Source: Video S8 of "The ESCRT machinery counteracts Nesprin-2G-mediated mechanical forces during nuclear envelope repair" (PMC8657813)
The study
The authors ask how human HT1080 cells cope with ruptures of the nuclear envelope between divisions, and what role is played by BROX, a protein that binds the ESCRT-III membrane-remodelling machinery, and by giant Nesprin-2 (Nesprin-2G), a part of the LINC complex that links the nucleus to the cytoskeleton.

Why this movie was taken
To watch cells under mechanical load. Live HT1080 cells migrate through silicone microchannels with 4 µm constrictions. Title labels name two conditions, apparently shown one after the other: wild type (WT), then BROX knockout (δBROX). Both stably express mCherry-NLS, which is normally held in the nucleus, so its loss from the nucleus reports a rupture, and GFP-hmN2G SR29-33, a shortened human Nesprin-2G reporter that includes the spectrin repeats 29-33. The display colours are not stated. Spinning-disk confocal; by the methods, z-stacks were taken every 5 min. A 10 µm scale is printed.

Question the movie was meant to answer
How do the Nesprin-2G reporter and the nucleus behave as a cell passes a constriction, and does this depend on BROX?

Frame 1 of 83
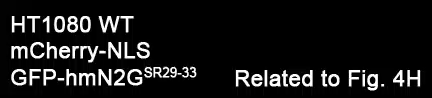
HT1080 cells are human fibrosarcoma cells that migrate well through tight spaces, and their nucleus, the largest and stiffest organelle, limits how easily they pass a 4 µm gap. Nesprin-2G sits in the outer nuclear membrane, binding SUN proteins in the perinuclear space and actin on the cytoplasmic side, so the LINC complex lets the cytoskeleton move the nucleus but also loads its envelope. In other confined-migration work, squeezing raises nuclear pressure, the lamina gives way locally, membrane blebs out and bursts, and ESCRT-III then helps reseal the hole. BROX binds ESCRT-III, and the experiment asks whether it also affects Nesprin-2G, and so the mechanical load, where the envelope is stressed.

The two reporters separate these questions. mCherry-NLS is imported continuously, so it should spill into the cytoplasm at rupture and return once the envelope is sealed and import catches up. The GFP mini-nesprin, carrying spectrin repeats 29-33, should show where the linker gathers or is lost along the nuclear rim.

This opening frame is only a title card announcing the wild-type cells, which still have BROX. No cell is visible, so nuclear integrity and Nesprin-2G distribution cannot yet be judged.

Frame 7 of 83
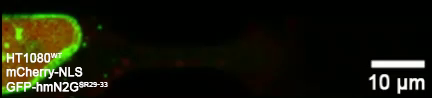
The wild-type cell has already sent its front through the constriction while its nucleus waits at the entrance: faint cytoplasm runs through the narrow neck and widens beyond it, with the rounded nuclear tip still behind. Thin cytoplasm deforms easily; the nucleus probably has to be pulled by actin ahead of it, pushed by contraction behind, or both.

mCherry-NLS fills the nucleus and is very weak in the cytoplasm, so the envelope appears sealed and importing, with no large rupture. The mini-nesprin lines the nuclear rim, as expected for an outer-membrane protein held by SUN partners, and looks somewhat heavier along the tip and the flank sloping toward the neck. That could be early gathering on the leading side, or membrane seen at a tilt; the trailing side is out of view, so front-to-back polarity cannot be judged. Bright patches within the nuclear outline are probably envelope folds, and the few mini-nesprin puncta ahead may be ER or vesicles.

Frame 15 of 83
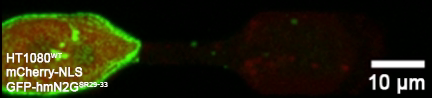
The wild-type nucleus has moved from waiting at the entrance to wedging itself into the constriction. It advances slowly at first, then its tip jumps about 4 µm in the last step and the blunt front becomes a cone pointing into the neck. Before that jump the leading envelope buckles, with a second mini-nesprin line and a thick patch inside the rim; once the tip tapers, these front folds largely smooth out. Slack envelope is probably being pulled taut by forward pulling, rear contraction or both. The fading patch suggests that much of the earlier heavy flank was folded or tilted membrane, though the mini-nesprin still marks the sides of the cone strongly.

mCherry-NLS stays concentrated in the nucleus, so there is no sign of a large rupture yet. The cell front has spread further into the chamber beyond, and its faint mCherry could be thicker cytoplasm with moving vesicles, although a small leak cannot be excluded.

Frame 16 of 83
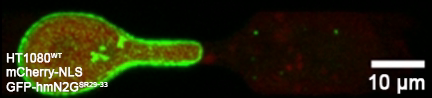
The wild-type nucleus has broken through the entrance and driven a straight finger into the constriction, its tip advancing about 11 µm in one step, far faster than during its wait outside. Its rear has also come forward into view, so the whole nucleus is being moved rather than only extruding a bleb. Chromatin and lamina probably yielded once the cone was seated, with pulling ahead, contraction behind, or both supplying the force.

With the trailing side visible, front-to-back polarity can now be judged: the mini-nesprin is thicker along the finger and shoulders than around much of the rear. This fits the linker gathering where load is high, although steep side walls seen edge-on would also look brighter. Patches at the throat and in the rear body suggest folds remain there.

mCherry-NLS fills the finger and does not rise in the front chamber, so even this sudden squeeze has caused no obvious rupture. A faint mCherry spot just ahead of the tip could be a vesicle or a minor leak.

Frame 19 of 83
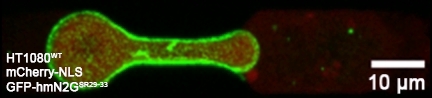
The wild-type nucleus is now threading through the constriction and re-expanding on the far side, becoming an hourglass as its contents move forward. Its tip covers about 11 µm in three slowing steps while the rear follows by only about 5 µm, so the nucleus is still stretching. The slowdown probably reflects the wide rear body resisting entry. The tip rounds into a bulb nearly 8 µm wide once the walls release it.

The envelope folds travel forward with the nucleus, so they are carried creases rather than folds fixed at the throat. The mini-nesprin stays strongest along the neck and one shoulder of the bulb, but thinner across the leading cap. This could mean loading along the flanks, or partly steep membrane seen edge-on, and it argues against simple gathering at the very front.

The envelope has probably leaked slightly. In the first step nuclear mCherry-NLS drops by about an eighth as the front cytoplasm rises by about a quarter, and the mCherry spot that sat ahead of the tip is gone; both levels then hold, so most of the reporter is retained. A new mCherry body then grows against the bulb's shoulder, beside a short mini-nesprin strand. It is probably a small nuclear herniation, although a vesicle is possible.

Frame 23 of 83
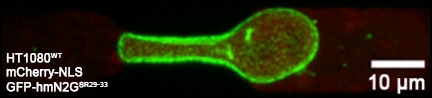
The wild-type nucleus ruptures just after the last view, stays open for about 10 min, then starts to refill while still in transit. In one step mCherry-NLS falls by about 40% throughout the nucleus and jumps in the front cytoplasm, leaving the two nearly level. They stay that way for three frames; only in the last step does the nucleus brighten as the front cytoplasm dims. Recovery needs a barrier that retains imported protein, so the hole was probably closed within about 10-20 min, although ESCRT-III and BROX are not imaged here. The cytoplasm behind stays much dimmer than that in front, presumably because the nucleus plugs the neck.

The mCherry body on the bulb's shoulder vanishes as the nucleus empties, which supports a herniation that burst. A mini-nesprin strand persists near that site, and the adjacent rim thickens, which could mark linker gathering at the wound or torn, folded membrane.

Rupture does not stop transport. The tip advances about 11 µm and the rear 13 µm, faster once most of the contents have passed; the front lobe swells to about 14 µm as the rear lobe empties into the neck.

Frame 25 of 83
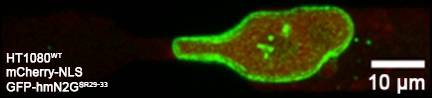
The wild-type nucleus keeps refilling while its tail is drawn through the neck, which strengthens the case that its envelope has been resealed. mCherry-NLS rises in both the front lobe and the tail as the front cytoplasm dims, so import is outpacing any remaining leak. A faint round mCherry patch reappears beside the lower front rim, near the old rupture site and the persistent mini-nesprin strand. It is probably the former bleb refilling with the nucleus, although a cytoplasmic vesicle is possible.

The rear advances about 10 µm and the tip nearly 7 µm, both slowing in the second step, so the nucleus shortens as the tail empties into the widening lobe. Cytoplasm follows through the neck behind it. The lobe becomes waisted and dents inward by the old wound, perhaps from uneven cytoskeletal load or a weakened lamina. Mini-nesprin stays heaviest along the squeezed flanks and thinner over most of the released lobe, while its internal creases travel forward with the nucleus.

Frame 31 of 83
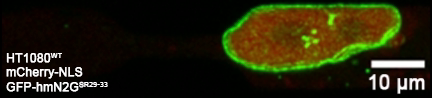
The wild-type nucleus has cleared the constriction and is relaxing into one broad body, completing its transit with the envelope apparently sealed. mCherry-NLS keeps accumulating inside as the cytoplasm dims, leaving darker areas that are probably nucleoli, and no second large leak appears.

Front and rear each advance about 9 µm, so the nucleus now moves mainly as a unit rather than shortening. It slows almost to a stop midway, then speeds up again, as if pulling or contraction eases and resumes. As the tail leaves the neck and widens, its envelope buckles into a mini-nesprin-lined loop, which then smooths out as the rear rounds, probably because slack membrane is taken up.

The heavy mini-nesprin along the squeezed flanks thins to a more even rim, which fits release of load but also loss of steep or stacked membrane. The indentation near the old wound deepens, flattens, then returns with a doubled rim, suggesting a persistently soft or unevenly loaded patch.

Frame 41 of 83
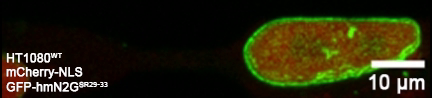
The wild-type nucleus pauses just past the constriction, with its repaired envelope holding. For about eight frames (roughly 40 min at the stated interval) it advances less than 2 µm, then moves about another 2 µm with little change in length. That last move is partly uncertain because the field jumps sideways by more than 3 µm at the same time. Cytoskeletal pulling and pushing are probably near balance, with the tail cytoplasm still in the neck.

mCherry-NLS stays concentrated inside, so the nucleus sustains compartmentalisation without another large rupture. The trailing corner rounds out early and remains smooth, probably as elastic lamina and chromatin recover shape. Mini-nesprin now outlines most of the rim fairly evenly but stays doubled and wrinkled along the lower front flank near the old wound, so some envelope slack outlasts transit. The internal creases also persist; the central cluster keeps its shape until the field jumps and looks simpler only then, which may be a new focal plane rather than remodelling.

An mCherry-NLS-positive body, probably a second cell's nucleus, enters from behind.

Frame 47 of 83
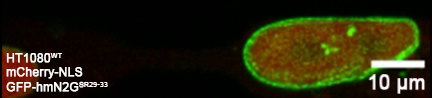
The wild-type nucleus stays parked beyond the constriction and spends this interval, about 30 min at the stated spacing, shifting its envelope folds instead of migrating. It drifts forward about 1 µm and returns with no net advance, which could be a small tug balanced by the tail still in the neck, or stage jitter.

mCherry-NLS remains nuclear with no new cytoplasmic rise, so the resealed envelope holds. Along the lower front flank near the old wound, the wrinkled mini-nesprin line does not smooth away: creases separate from the rim into two or three parallel inner lines, then blur into a broad textured band, and the front corner stays heavy. Such splitting and sliding favours folded membrane over linker enrichment for much of that signal, and the slack has not yet been taken up. The central crease clusters persist.

A small mini-nesprin punctum seems to pass forward through the neck and settle behind the nucleus, perhaps a vesicle. Mini-nesprin now edges the body behind, supporting its identity as a second nucleus.

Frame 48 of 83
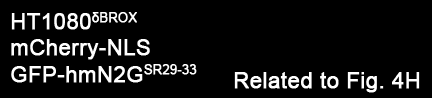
The movie now switches to HT1080 cells lacking BROX, with the same two reporters. This is a title card with no cell in view, so the vanished nucleus marks a cut between recordings and says nothing about its fate. The wild-type cell was last seen parked with mCherry-NLS still nuclear.

That cell sets the comparison: one large rupture during transit, probably after a slight leak, refilling that began within about 10-20 min, and mini-nesprin that was heavy along the squeezed flanks before largely evening out, except for folds near the wound. If BROX mainly helps close the hole, mCherry-NLS should return slowly or escape again. If it instead relieves LINC-borne load around the wound, the knockout might keep or build up mini-nesprin there and deform more, with repair suffering as a consequence. The two can overlap, and ESCRT-III might still seal the envelope without BROX. One cell per condition can illustrate a difference but cannot establish it.

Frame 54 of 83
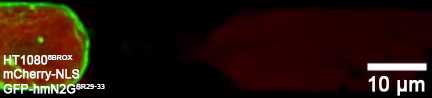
The BROX-knockout nucleus is at the same stage where the wild-type cell began: its blunt front waits at the constriction entrance. Faint mCherry fills the chamber ahead and tapers back toward the neck, probably this cell's own leading cytoplasm. The neck is almost empty of signal apart from a few very faint mini-nesprin specks, so a separate cell ahead cannot be excluded.

mCherry-NLS remains clearly higher in the nucleus than in the chamber, so the envelope is retaining the reporter, and losing BROX has not abolished this barrier. The visible cytoplasmic signal could be baseline mCherry or the remnant of an earlier leak; without the cell's history this view cannot separate them.

Mini-nesprin forms a continuous rim, doubled at the leading shoulder, with a few spots inside that are probably envelope folds. The wild-type nucleus also had a heavy, folded front before entry, so this is not yet a BROX-dependent difference. The rear is out of view, leaving front-to-back polarity unknown.

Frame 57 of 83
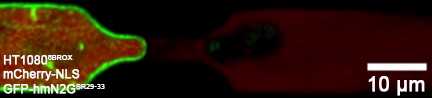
The BROX-knockout nucleus moves from waiting to entering: its tip advances about 2 µm per step while tapering, then nearly 6 µm as it forces a finger into the constriction. Internal mini-nesprin spots also move forward, by about 7 µm, so the body is being carried in while its front stretches. The folded leading envelope smooths out, as in wild type, so entry and slack take-up do not visibly require BROX.

Mini-nesprin marks the cone's flanks strongly and continues around the tip, but steep membrane could contribute. mCherry-NLS remains nuclear; the slight brightening in the front chamber is too small to establish a leak.

Ahead of the nucleus, mini-nesprin puncta and an mCherry-poor region pass through the neck into the chamber. They are probably a packed organelle cluster or vacuole swept forward by cytoplasmic flow or active transport. This traffic, with faint cytoplasm now spanning the neck, makes the chamber very likely this cell's own front rather than a separate cell.

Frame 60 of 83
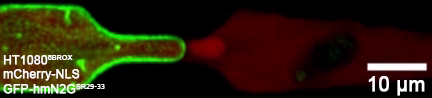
The BROX-knockout nucleus now herniates and ruptures at its leading tip, while still entering the neck. An mCherry-NLS-filled body pops out ahead of the tip and fades one step later, as mCherry falls in the nucleus and rises in the chamber. This is probably a chromatin-poor bleb bursting, a clearer version of the wild-type spot. A larger one, about 5 µm long, then appears at the same site, brighter than nucleus or cytoplasm. It must have some barrier, so local resealing and refilling is possible without BROX, yet the nucleus dims further, suggesting continued or repeated leakage.

The bleb has no visible mini-nesprin rim, as if membrane there has separated from lamina and SUN anchors. Mini-nesprin stays strongest along the flanks and continuous at the tip, with no obvious gathering at the wound so far.

Transport continues at about 2 µm per step, steadier than the wild-type lunge; internal folds advance nearly as far as the tip, so the body follows. The organelle cluster moves on into the front.

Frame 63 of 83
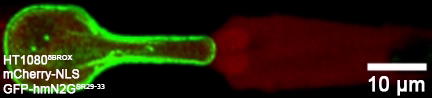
The BROX-knockout nucleus keeps feeding into the neck while its front wound goes through another cycle of bleb collapse and refilling. The mCherry-filled bleb fades and broadens over two steps, then two rounded, brighter lobes, each about 5 µm, stand side by side ahead of the tip. They are probably new or refilled chromatin-poor herniations, though one cleft bleb is possible. The nucleus meanwhile stays dim, close to the cytoplasm, so leakage still outpaces import. The wild-type nucleus was refilling at a similar delay, but one cell each cannot assign this to BROX.

Tip and internal spots both advance about 5 µm, slower after the first step, so the nucleus moves largely as a body. Its rear comes into view with a thinner mini-nesprin rim than the throat flanks, where inward folds are dragged forward and flattened into layered strands. Stacked membrane thus explains much of that thickening, while mini-nesprin remains thin and unbroken at the tip, without clear wound enrichment. The lobes still lack a mini-nesprin rim.

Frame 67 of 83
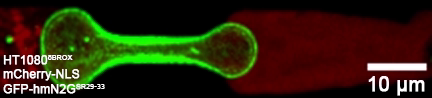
The BROX-knockout nucleus comes through the neck with its envelope still leaky. The two mCherry-filled lobes at the tip burst or empty within one step, and the nucleus drops again, to little more than half the level of the front cytoplasm. Two steps later faint mCherry patches reappear at the tip as the nucleus brightens slightly; both are lost in the next frame, so any resealing is probably brief. This is roughly 40-45 min after the first rupture, whereas the wild-type nucleus was refilling within 10-20 min. It fits slower or less durable repair without BROX, but a larger wound or repeated tearing could do the same in a single cell.

Transport is unaffected: tip, rear and internal spots all advance about 6-7 µm, with steps lengthening slightly, so the nucleus moves largely as a unit. Its tip swells from about 5 to 9 µm as the rear lobe shrinks, giving a dumbbell.

Mini-nesprin keeps building up along the neck: the layered strands merge into heavy bands, and the signal across the neck has nearly doubled since frame 60, whereas it stayed almost flat while the wild-type nucleus filled its neck. Stacked membrane, load-driven gathering or both could do this. The released cap is much thinner, so no selective wound enrichment is evident. Patchy mCherry-containing cytoplasm follows behind, although a second cell is possible.

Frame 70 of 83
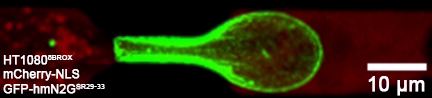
The BROX-knockout nucleus pops through the constriction without regaining its barrier. The advance accelerates from about 2.4 to 3 and then 6-7 µm per step, with the last lunge coming as the wide rear lobe collapses into the neck. That widest part was probably the main resistance; the front lobe swells from about 9 to 13.5 µm as contents cross. Wild type passed much the same way, so BROX is not needed for transport here.

mCherry-NLS creeps from about 0.6 to 0.8 of the front-cytoplasm level but is still below it some 55-60 min after the first rupture, with no new bleb. The hole may remain open, or import may be only starting to catch up.

Mini-nesprin's heavy bands reach their peak, bright enough to saturate the display, and are carried forward onto the front lobe's shoulders, fraying into strands, while the squeezed rear crumples into a bright corner. Folding explains part of this; the leading cap stays thin.

Granular mCherry cytoplasm and a mini-nesprin punctum trail into the neck, favouring this cell's own tail; the granules may be lysosomes holding degradation-resistant mCherry.

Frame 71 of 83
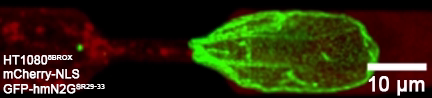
The BROX-knockout nucleus springs out of the constriction in its fastest step so far. Its rear advances about 13 µm while its tip and the internal spot move about 10 µm, so it recoils from roughly 35 to 32 µm long as the squeezed part empties into the lobe. Stored elastic strain probably adds to cytoskeletal pulling or rear contraction now that little nucleus remains to resist.

The heavy mini-nesprin bands open into thinner lengthwise lines converging on a puckered tail at the neck exit. These look like pleats made when the envelope's circumference was gathered in the neck, so much of the band was probably stacked membrane, though real linker gathering is not excluded. The leading cap becomes blunter and slightly crinkled, without a clear mini-nesprin accumulation at the old wound.

mCherry-NLS still does not refill the nucleus, so freeing it from the neck has not promptly restored its barrier. Granular cytoplasm now extends through the neck right behind it, and the mini-nesprin punctum follows, further supporting this cell's own tail.

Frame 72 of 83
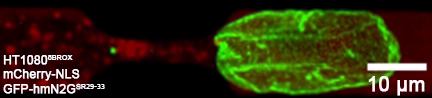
The BROX-knockout nucleus has sprung free and is now settling into a blunter shape, as if most of the strain stored in the neck has been spent. Its rear moves about 4 µm and its tip about 3.5 µm, against 13 and 10 µm one step earlier, so the recoil is nearly over and the nucleus travels mainly as a unit. In other work, HT1080 nuclei also spring forward and round up on leaving a tight pore [PMC6627020].

The puckered tail opens into a broad, slightly notched rear. Much of its heavy mini-nesprin spreads into patches, supporting gathered membrane, but two long pleats persist, so the envelope has not yet taken up its slack. The leading rim now looks thicker and partly doubled by mini-nesprin. That could be buckling as the front rounds, or the first linker gathering near the old wound.

mCherry-NLS has now drawn level with the front cytoplasm, the nucleus brightening as the cytoplasm dims. This is the first sign of refilling, 65-70 min after the first rupture, though one frame could also reflect the nucleus spreading. A small mCherry spot at the rear corner may be a vesicle or a tiny bleb. Granular cytoplasm and the mini-nesprin punctum advance about 6 µm behind, consistent with the cell retracting its tail.

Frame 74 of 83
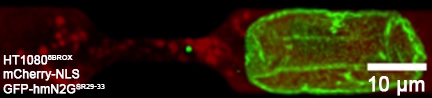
The BROX-knockout nucleus is now refilling, as its recoil ends and its tail cytoplasm catches up. mCherry-NLS climbs above the front cytoplasm, to about 1.2 and then 1.3 times its level, so import again outpaces leakage and the hole has probably closed or shrunk. That comes some 70-80 min after the first rupture, far later than in wild type, and just after the squeeze was released. Lower tension may have let the wound seal, but exit and repair could simply coincide.

The rear and tip each advance about 2-2.5 µm per step, whereas the granular cytoplasm and mini-nesprin punctum move about 6.5 µm per step through the neck, probably driven by rear contraction and cytoplasmic flow. The leading granules then spread into the chamber behind the nucleus.

The notched rear flattens into a blunt face and its bright patches thin out, further supporting gathered membrane there. One long pleat fades, but the other persists. At the front, the doubled rim separates into an outer edge and an arc up to about 5 µm behind it. This favours a fold or the edge of a tilted cap over linker gathering at the wound, although some enrichment could be hidden within it. The small rear-corner mCherry spot is gone, with no visible leak from it.

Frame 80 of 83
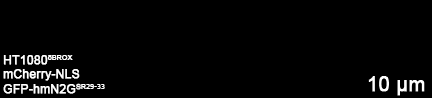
The BROX-knockout cell completes its transit by retracting its tail, with its nuclear barrier partly restored. The nuclear rear moves about 20 µm over five steps (3-5 µm each), faster than just after the recoil. The mini-nesprin punctum first gains on the nucleus by 7.5 µm in one step, then settles about 4.5 µm behind it. Granules drain from the entry chamber through the neck, leaving thin, ragged-edged cytoplasm; no second nucleus follows, so this is the cell's own tail. Rear contraction with adhesion release probably drives it.

The rear rounds, and mini-nesprin splits there into an outer rim and an inner arc, probably a tilted cap edge or crease like that at the front. The last long pleat largely fades as slack is taken up. The leading wound leaves view, so later linker gathering there cannot be judged.

mCherry-NLS rises only slightly more, then levels off, brighter than the cytoplasm between the granules behind it but at only about two-thirds of its level before rupture, roughly 100 min after the first rupture. This is delayed and still incomplete recovery, not a permanent loss of the barrier; a remaining leak, weak import or bleaching could each hold it there. The final blank means the recording ended, not cell death.

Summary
The cytoskeleton hauls a stiff nucleus through a 4 µm gap, probably partly through LINC linkers, and the load can tear its envelope. Times assume 5 min per frame. The wild-type nucleus waited at the entrance, then lunged in (frames 15-16). After a probable slight leak (frame 17), it ruptured about 20 min after the lunge, as mCherry-NLS spilled forward (after frame 19), stayed open for about 10 min, and was refilling by frame 23, implying the hole had closed. It cleared the neck by frame 31, about 75 min after entry, then rounded and parked with mCherry-NLS retained to frame 47. The BROX-knockout nucleus entered by frame 57 and ruptured at its tip between frames 58 and 59. mCherry-filled blebs there burst and refilled, while the nucleus fell below the cytoplasm (frames 61-70). It sprang out at frames 70-71, and only then refilled, drawing level with the cytoplasm at frame 72 and levelling off by about frame 76 at roughly two-thirds of its level before rupture. In both cells the mini-nesprin was heaviest along the squeezed flanks, and much of it dispersed after release.

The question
Partly answered. In both cells the nucleus stretched, ruptured and got through, with mini-nesprin thick on the neck flanks and thinner over the leading cap (frames 19-23, 60-70). The clearest difference is recovery: wild type began refilling 10-20 min after its large rupture, while still in the neck, whereas the knockout needed 65-70 min, after repeated blebbing and exit, and had not fully recovered when it left view. The reporter also behaved differently: the signal across the neck stayed almost flat in wild type (frames 16-23) but nearly doubled in the knockout (frames 60-69, where it saturates the display). This fits BROX limiting Nesprin-2G under load, but membrane stacking could also explain it. Selective linker gathering at the knockout wound was not seen. With one cell per condition and different rupture sites and histories, the movie illustrates BROX dependence without establishing it.

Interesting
1. Knockout tip blebs lacked a visible mini-nesprin rim yet held mCherry-NLS more brightly than the nucleus (frames 60-63). They may be chromatin-poor herniations, stripped of SUN anchors, that seal locally; in HT1080 and other cells, nuclear blebs hold less DNA than the nuclear body [PMC11883270]. Moderately sure. Image SUN2, lamin B1, chromatin and CHMP4B together.

2. Flank bands opened into lengthwise pleats after exit (frames 70-74), so the neck probably gathers excess envelope, and bright mini-nesprin is not simply recruitment. Fairly sure for part of the signal. Compare its ratio to a general nuclear membrane marker, or use electron microscopy.

3. The knockout nucleus began to refill within about 5-10 min of springing free (frames 71-74), so release of the squeeze may be what let the wound close when BROX was missing. Low to moderate confidence, since exit and slow repair could coincide. Track many cells for refilling time against exit time, with BROX rescue, LINC disruption and myosin inhibition.

